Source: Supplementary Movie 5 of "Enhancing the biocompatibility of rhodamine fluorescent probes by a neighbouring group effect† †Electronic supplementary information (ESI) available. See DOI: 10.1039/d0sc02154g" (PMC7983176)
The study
The authors make positional isomers of rhodamine dyes, couple them to small molecules that bind tubulin, actin or DNA, and test the probes in living cells by wide-field, confocal, Airyscan and STED microscopy.

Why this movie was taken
It is part of the STED tests of the tubulin probes. A living human fibroblast was stained with 100 nM 4-610CP-CTX, a far-red rhodamine-type dye linked to a derivative of the taxane drug cabazitaxel, which binds microtubules. The probe was not washed off before imaging. Grey levels show probe fluorescence. The left panel is confocal, the right panel is STED (a super-resolution method), of the same field. The clock is printed in seconds, from 0 s to 307 s; the file has 200 frames. The legend gives the scale bar as 5 µm, but the pixel sizes in the methods suggest it may be shorter, so treat absolute sizes with caution. No drug other than the probe is mentioned.

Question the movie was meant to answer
How does the labelled structure appear in each imaging mode, and what happens to it and to its signal, if anything, during repeated imaging?

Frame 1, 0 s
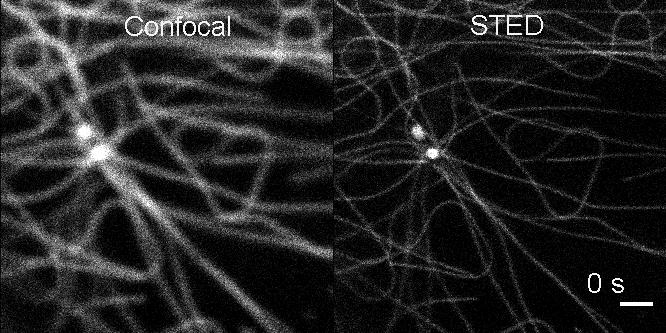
The fibroblast holds an interphase-like microtubule array: hollow polymers of α/β-tubulin that serve as tracks for motors and organise the cell's interior. In most fibroblasts, many are nucleated and anchored at the centrosome by their minus ends, while plus ends grow and shrink. Here many filaments converge on the brighter of two compact foci, so the pair is probably the two centrioles of a centrosome, with the focus at the hub perhaps the mother, which usually anchors more microtubules. Centriole walls pack triplet microtubules into a tiny volume, which would explain their strong signal, although a probe-rich deposit cannot be excluded from one frame.

The taxane part of 4-610CP-CTX should occupy the β-tubulin site in the microtubule lumen, so brightness reports bound probe on polymer. Microtubules sweep outward, cross, bend and even loop, implying flexing under load or confinement. Confocal merges neighbours into broad bands; STED separates the thick tract leaving the hub into several thin microtubules.

The series asks whether this lattice stays labelled under repeated STED. Unwashed probe could replace bleached molecules, but taxanes can also stabilise microtubules and suppress their dynamics. At this point the array is intact and continuously labelled; one frame cannot show whether it is dynamic.

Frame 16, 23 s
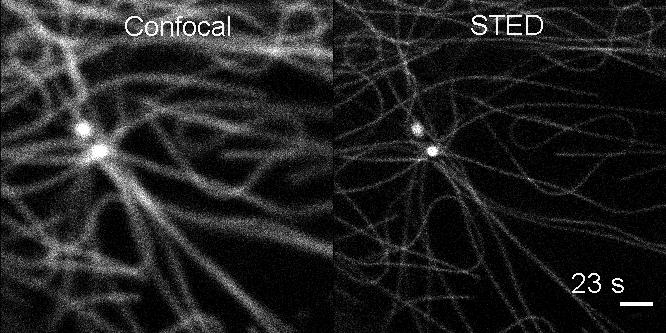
The microtubule array is mechanically active while its organising hub stays put, apart from a slight drift shared with the whole field. In the sparse region beside the centrosome, one looped microtubule has a visible near end beyond the upper crossing and changes little at first. From about 12 s it moves faster: the near end withdraws past the crossing, covering about one scale-bar length between roughly 14 and 19 s, while its V-shaped bend shallows and lifts and its far loop bulges outward. Withdrawal at one side with extension at the other fits lengthwise sliding of an existing polymer better than disassembly alone. Kinesin or dynein probably pushes it, with stored bending energy helping; movement out of focus could mimic part of the withdrawal. Nearby, a wavy pair running outward straightens, so tension or load there has also shifted.

Other free ends are calmer. One above the loop and one in the lower array stay almost in place, and the hub-facing end of a straight microtubule under the loop slips back by less than a third of a bar. That would fit taxane-suppressed growth and shrinkage, but natural pausing is equally possible over 23 s. Filaments remain continuously labelled, although their signal has already fallen by roughly a tenth in both modes, probably by bleaching.

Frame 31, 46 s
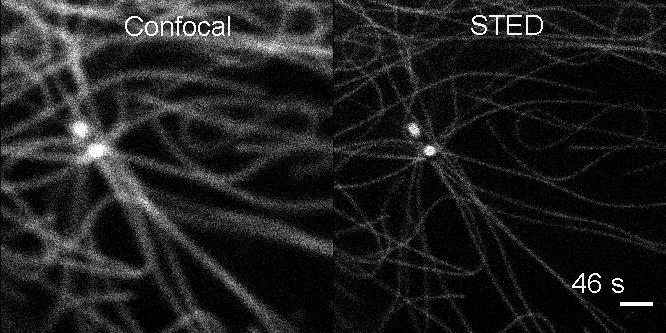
Forces within the array keep rearranging existing microtubules. The V-shaped bend of the looped microtubule makes a quick further lift by 27 s, then shallows slowly, while the far loop continues to bulge outward. This supports the earlier idea of lengthwise sliding with relaxation of stored bending, probably driven by motors. Under the loop, the straight microtubule's hub-facing end recedes by about half a scale-bar length and shifts slightly sideways. Slow depolymerisation or sliding could each do this.

The tract leaving the centrosome splays from about 27 s: STED shows its microtubules separating, while confocal shows only a broader band. Loose crosslinking or altered tension could permit this. The paired foci shift only slightly, much as the whole field does, so the hub remains a stable organiser.

The end in the lower array also backs off, by about a third of a bar, and the end above the loop by less. Ends are therefore not frozen, but none shows the rapid growth or collapse expected of vigorous dynamic instability, which remains compatible with taxane damping. Filaments stay continuous while their signal drops to about 15–20% below the start in both modes, so bleaching already outpaces replacement by unwashed probe, unless focus has shifted.

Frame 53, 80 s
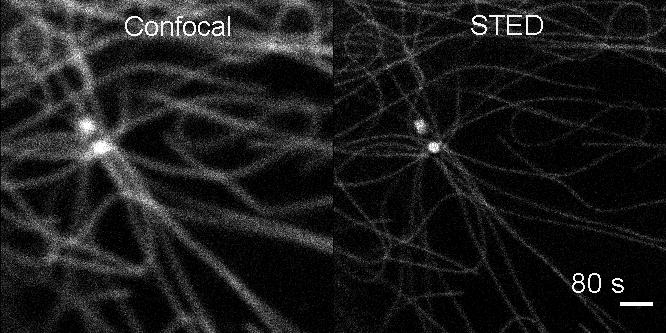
The array drifts as a whole while one microtubule end keeps retreating. Both foci shift toward the looped-filament side, but filaments across the field shift the same way by nearly the same amount, so cell or stage drift explains most of the hub's displacement. The dimmer focus moves a little farther than the brighter one, turning the pair by about 5°. Only this small rotation is clearly local; uneven tugging by attached microtubules could cause it.

Under the far loop, the hub-facing end of the straight microtubule recedes by about another third of a scale-bar length, bringing its retreat since the start to about one bar. Its brighter terminal stretch shortens while the inner limit of that stretch stays roughly in place, which fits slow depolymerisation better than sliding of the whole filament, although overlap or tilt could mislead. The looped microtubule's own near end also recedes by about half a bar while the far loop has nearly stopped bulging, so sliding alone explains this stage less well.

On the hub's opposite side, STED resolves microtubules bowing into a fan by about 57–80 s, whereas confocal shows a diffuse band. The outgoing tract opens most around 57 s, then partly closes, so its splaying was reversible flexing.

Signal is now about a quarter below the start, yet filaments stay continuous, without widespread lattice breakdown.

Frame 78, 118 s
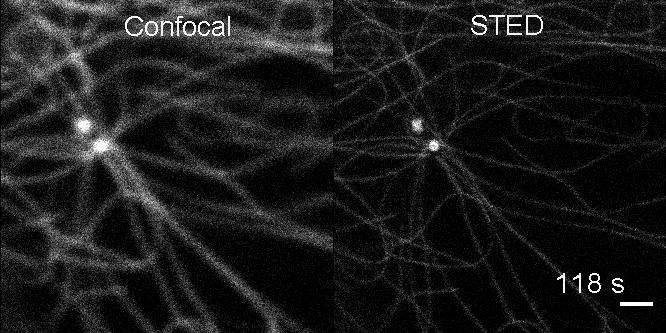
The array still deforms locally while its hub keeps pace with the slow drift of the whole field. In the region below the centrosome, a sharp corner, where a transverse microtubule meets one curving down from the hub side, persists to about 91 s. Its outgoing side then bows outward, and by about 103–106 s the corner has become a broad, rounded loop. A tether or crosslink may have released, letting stored bending relax, or motors may have pushed extra length into the loop; overlapping filaments make it hard to prove that this is one polymer. The tract leaving the centrosome also reopens during this interval, perhaps sharing that load. Above the hub, an arched microtubule bows more steeply, consistent with growing compression.

The hub-facing end under the far loop reverses. It advances by about half a scale-bar length, mostly between 80 and 96 s, and its brighter terminal stretch lengthens again. This would fit rescue and slow regrowth, though sliding back cannot be excluded. Either way the end is still mobile in the presence of the taxane. The far loop itself is nearly unchanged.

Filaments look fainter and grainier in both modes, at about two thirds of their starting signal, but remain traceable. Bleaching outpacing probe exchange, or slight defocus, could explain this; widespread depolymerisation is not evident.

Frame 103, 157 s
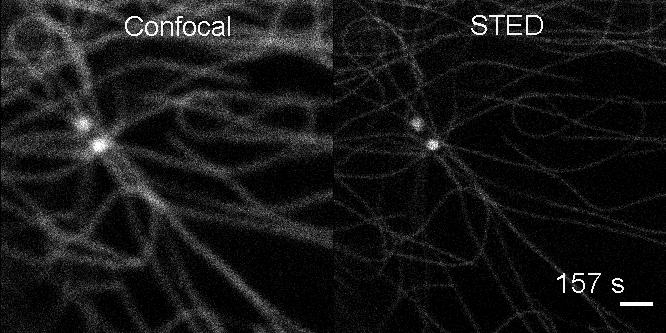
Active forces, and not elastic relaxation alone, now seem to be shaping the loop below the centrosome. Its upper arc shifts slightly toward the hub and stays close to the outgoing tract, while its outer flank and lower bend creep inward, leaving a narrower, more peaked loop. Bending energy alone should have kept it broad, so motors or a crosslink to the tract probably hold it. The tract bends where they meet, which would fit shared load, but simple overlap could look similar.

Above the hub, an angular crossing becomes a smoother curved bundle between about 139 and 157 s, suggesting another local release or sliding event. The brighter focus holds position. The dimmer one loses roughly a fifth of its STED signal late in the interval, faster than its partner, which suggests that it tilts or leaves focus as well as bleaching.

Free ends move slowly in both directions. On the hub side opposite the far loop, one end extends by about 0.4 of a scale-bar length beyond a fixed crossing between about 131 and 157 s, by growth or sliding. The end above the far loop retreats by about a third of a bar. Taxane may slow end dynamics, but has not abolished end movement. Filaments keep dimming to about 60% of the start, yet most remain traceable, so signal loss still need not mean depolymerisation.

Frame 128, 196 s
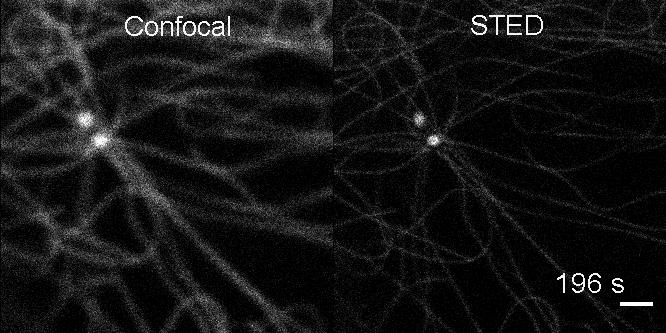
The looped microtubule beside the centrosome slides again, linking its two sides. Between about 171 and 190 s its free near end withdraws by about 0.6 of a scale-bar length and swings, while its far loop bulges outward by about a third of a bar. Loss of reach on one side with gain on the other again favours lengthwise transport, probably by motors, although some disassembly at the end could contribute.

Below the hub, the lower loop's sharp bend opens into a smooth curve, beginning after about 165 s and mostly done by 176–184 s, suggesting that a local constraint eased and bending stress relaxed while its peak stayed near the tract. The outgoing tract loses its kink and straightens over the same period.

Both foci travel away from the lower loop from about 163 to 185 s at nearly constant spacing. Filaments across the field drift the same way and account for about half of that, so the hub's own step is less than a tenth of a bar. Dynein pulling could cause such a step, and it may have tensed the tract, but the displacement is too small to be sure.

The dimmer focus does not continue its earlier fading, which favours focus change over progressive bleaching there. Thin filaments keep losing signal but remain traceable, still without evidence of widespread disassembly.

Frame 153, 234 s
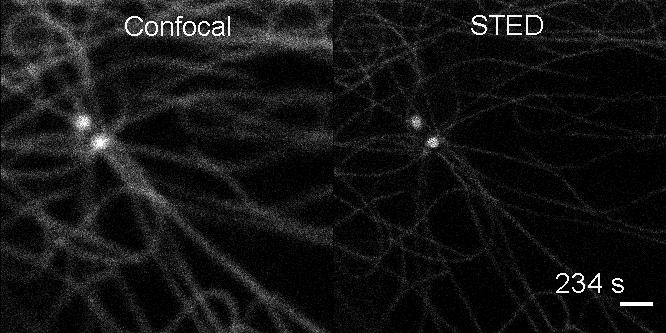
Individual microtubules swing and bend while the centrosome makes only a slight move. On the hub side opposite the far loop, the free-ended microtubule pivots about its crossing between about 196 and 205 s, so that its tip points more toward the hub. The quick pivot with little length change fits a sideways push or the release of a constraint, rather than growth.

Both foci step slightly sideways by about 216 s and then back a little toward the lower loop by 234 s, at nearly constant spacing. Relative to the surrounding array these steps are below a tenth of a scale-bar length. The outgoing tract broadens and bends again, its microtubules separating in STED before converging farther out. Slackening as the hub moves toward it is possible, but forces on the tract itself could do the same.

Below the hub, the loop's inner flank bows out, so the narrow peak becomes rounder, mostly after about 222 s. Farther along the tract, an arched microtubule shifts sideways and tightens into a small hairpin-like bend, most evident in confocal. Passive relaxation would flatten it, so motors or compression probably drive this.

Filaments are at about half their starting signal but continuous, and both foci stay bright: bound probe persists, and rearrangement still exceeds any clear disassembly.

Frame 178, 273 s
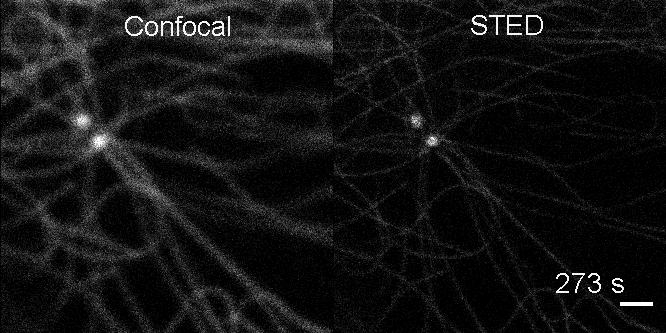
Lateral forces on the outgoing tract now change its shape almost independently of the centrosome. The paired foci creep only slightly, at nearly constant spacing and with almost no drift of the field, yet the tract tightens by about 247 s, opens into separate strands by 261 s, and ends bowed and kinked. Motors, crosslinks and neighbouring microtubules along the tract probably set its shape more than hub position does.

The lower loop's upper arc broadens against the tract, where the kink lies, so contact or a crosslink could transmit load, although overlap remains possible. Farther out, the small hairpin-like bend persists and widens somewhat, suggesting partial relaxation. The foot of the hairpin stays a bright node, probably several overlapping microtubules, and a strand connects it to the tract. Such a junction could hold the bend against its own stiffness, but crossing without attachment would look alike.

The far looped microtubule, including its near bend, is faint in STED but still continuous. Low signal is therefore the better reading than local disassembly. The hub-facing end beneath it wavers within about a third of a scale-bar length without a lasting advance or retreat. Across the array, signal falls only slowly now, to a little under half of the start, and most filaments remain connected.

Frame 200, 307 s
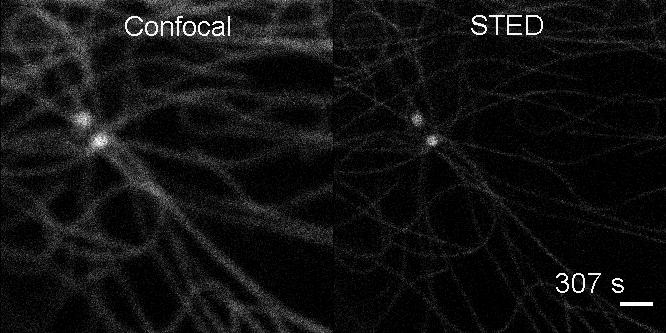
The centrosome now holds nearly still while its microtubules keep flexing, so most of the visible change comes from bending along the filaments. The outgoing tract still shows separate, shifting strands, again without matching hub movement. Below it, the lower loop rounds into a nearly circular outline against the tract. Reduced confinement and relaxing bending stress probably contribute, although overlap still prevents proof of one closed polymer.

The far looped microtubule remains traceable around both of its bends, and the hub-facing end beneath it stays close to its recent position. Signal has become the limit to following thin filaments, more than any visible loss of polymer.

Over 307 s, bound probe declines to a little under half of its starting signal in both modes, probably because bleaching exceeds replacement by unwashed probe. The loss slows with time, which would fit partial replacement but also ordinary bleaching. The array stays connected and mobile. Several free ends have advanced or retreated slowly, by up to about one scale-bar length, and none has collapsed quickly over a long distance without matching movement elsewhere in its filament. That pattern fits taxane damping of end dynamics rather than complete arrest, yet without a probe-free control this remains unproven. Bending and transport clearly continue.

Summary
Microtubules, polymers of α/β-tubulin, radiate from a probable centrosome and serve as tracks and springs loaded by motors, crosslinks and neighbouring filaments. The array stays connected for 307 s while changing shape. From about 12 to 46 s, a looped microtubule withdraws its near end, lifts its V-shaped bend and bulges at its far side, probably by sliding and elastic relaxation; a similar coupled movement recurs at about 171–190 s. The tract leaving the hub repeatedly splays and tightens from 27 s onward. Below the hub, a sharp corner opens between about 91 and 106 s into a loop, which is narrow by 157 s, opens again by about 180 s and is nearly circular at 307 s.

The paired foci keep roughly constant spacing. Until about 196 s the whole field drifts slowly one way, by nearly half a scale-bar length, and this explains most of the hub's displacement; the hub's own movements are much smaller. Free ends move slowly in both directions: the hub-facing end under the far loop retreats about one bar by 77 s, then regains about two thirds of it by 133 s. Bound-probe signal falls throughout.

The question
The movie answers this partly. It is clear on imaging mode: confocal merges neighbouring microtubules into broad bands, whereas STED separates them into thin filaments, especially in the outgoing tract. It is also clear that repeated imaging leaves an array that is labelled and mobile. Filament signal falls in both modes alike, by about a tenth at 23 s, a quarter at 80 s, 40% at 157 s and a little over half at 307 s, yet the foci and most filaments remain traceable in STED. The early foci are too bright for the display range, so their loss cannot be compared fairly with that of filaments. Bleaching faster than replacement by unwashed probe is the likely cause, but defocus may contribute, and exchange was not measured. Without a probe-free or low-light control, the movie cannot show whether taxane or light altered dynamics.

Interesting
First, free ends creep while filaments bend strongly. The hub-facing end moved at roughly one to two bar lengths per minute at most, and reversed. In interphase MCF7 cells, 150 nM paclitaxel slowed shortening from about 14 to 8 µm/min and left ends paused for about three quarters of the time (PMC4015978). If the bar is nearer 1 µm than 5 µm, the ends here are slower still, as taxane damping would predict; at 5 µm they would be within the usual range. I am moderately sure of the pattern but unsure of the cause. Compare EB3 comets and end movements across probe doses and with a non-taxane label.

Second, the looped microtubule moves quickly twice, and the tract later reshapes with little hub movement. Forces may act along filaments through motors or crosslinks. Deformation is well supported; sliding is only likely. Photobleached marks on tubulin would distinguish sliding from growth, and dynein or kinesin-1 inhibition would test the drivers.

Third, filaments converge on one of the two foci, and both remain bright at 307 s. In STED the hub focus is round with a slightly dimmer centre and its partner is elongated, as expected for two barrels lying at an angle; elsewhere in this study the same probe resolves a tube-like centriole. They may be mother and daughter centrioles with dense, taxane-accessible tubulin. I am fairly confident that they are a centriole pair, less so of which is the mother. Co-label centrin with the mother-specific proteins ninein or CEP164; FRAP could separate slow bleaching from probe exchange.

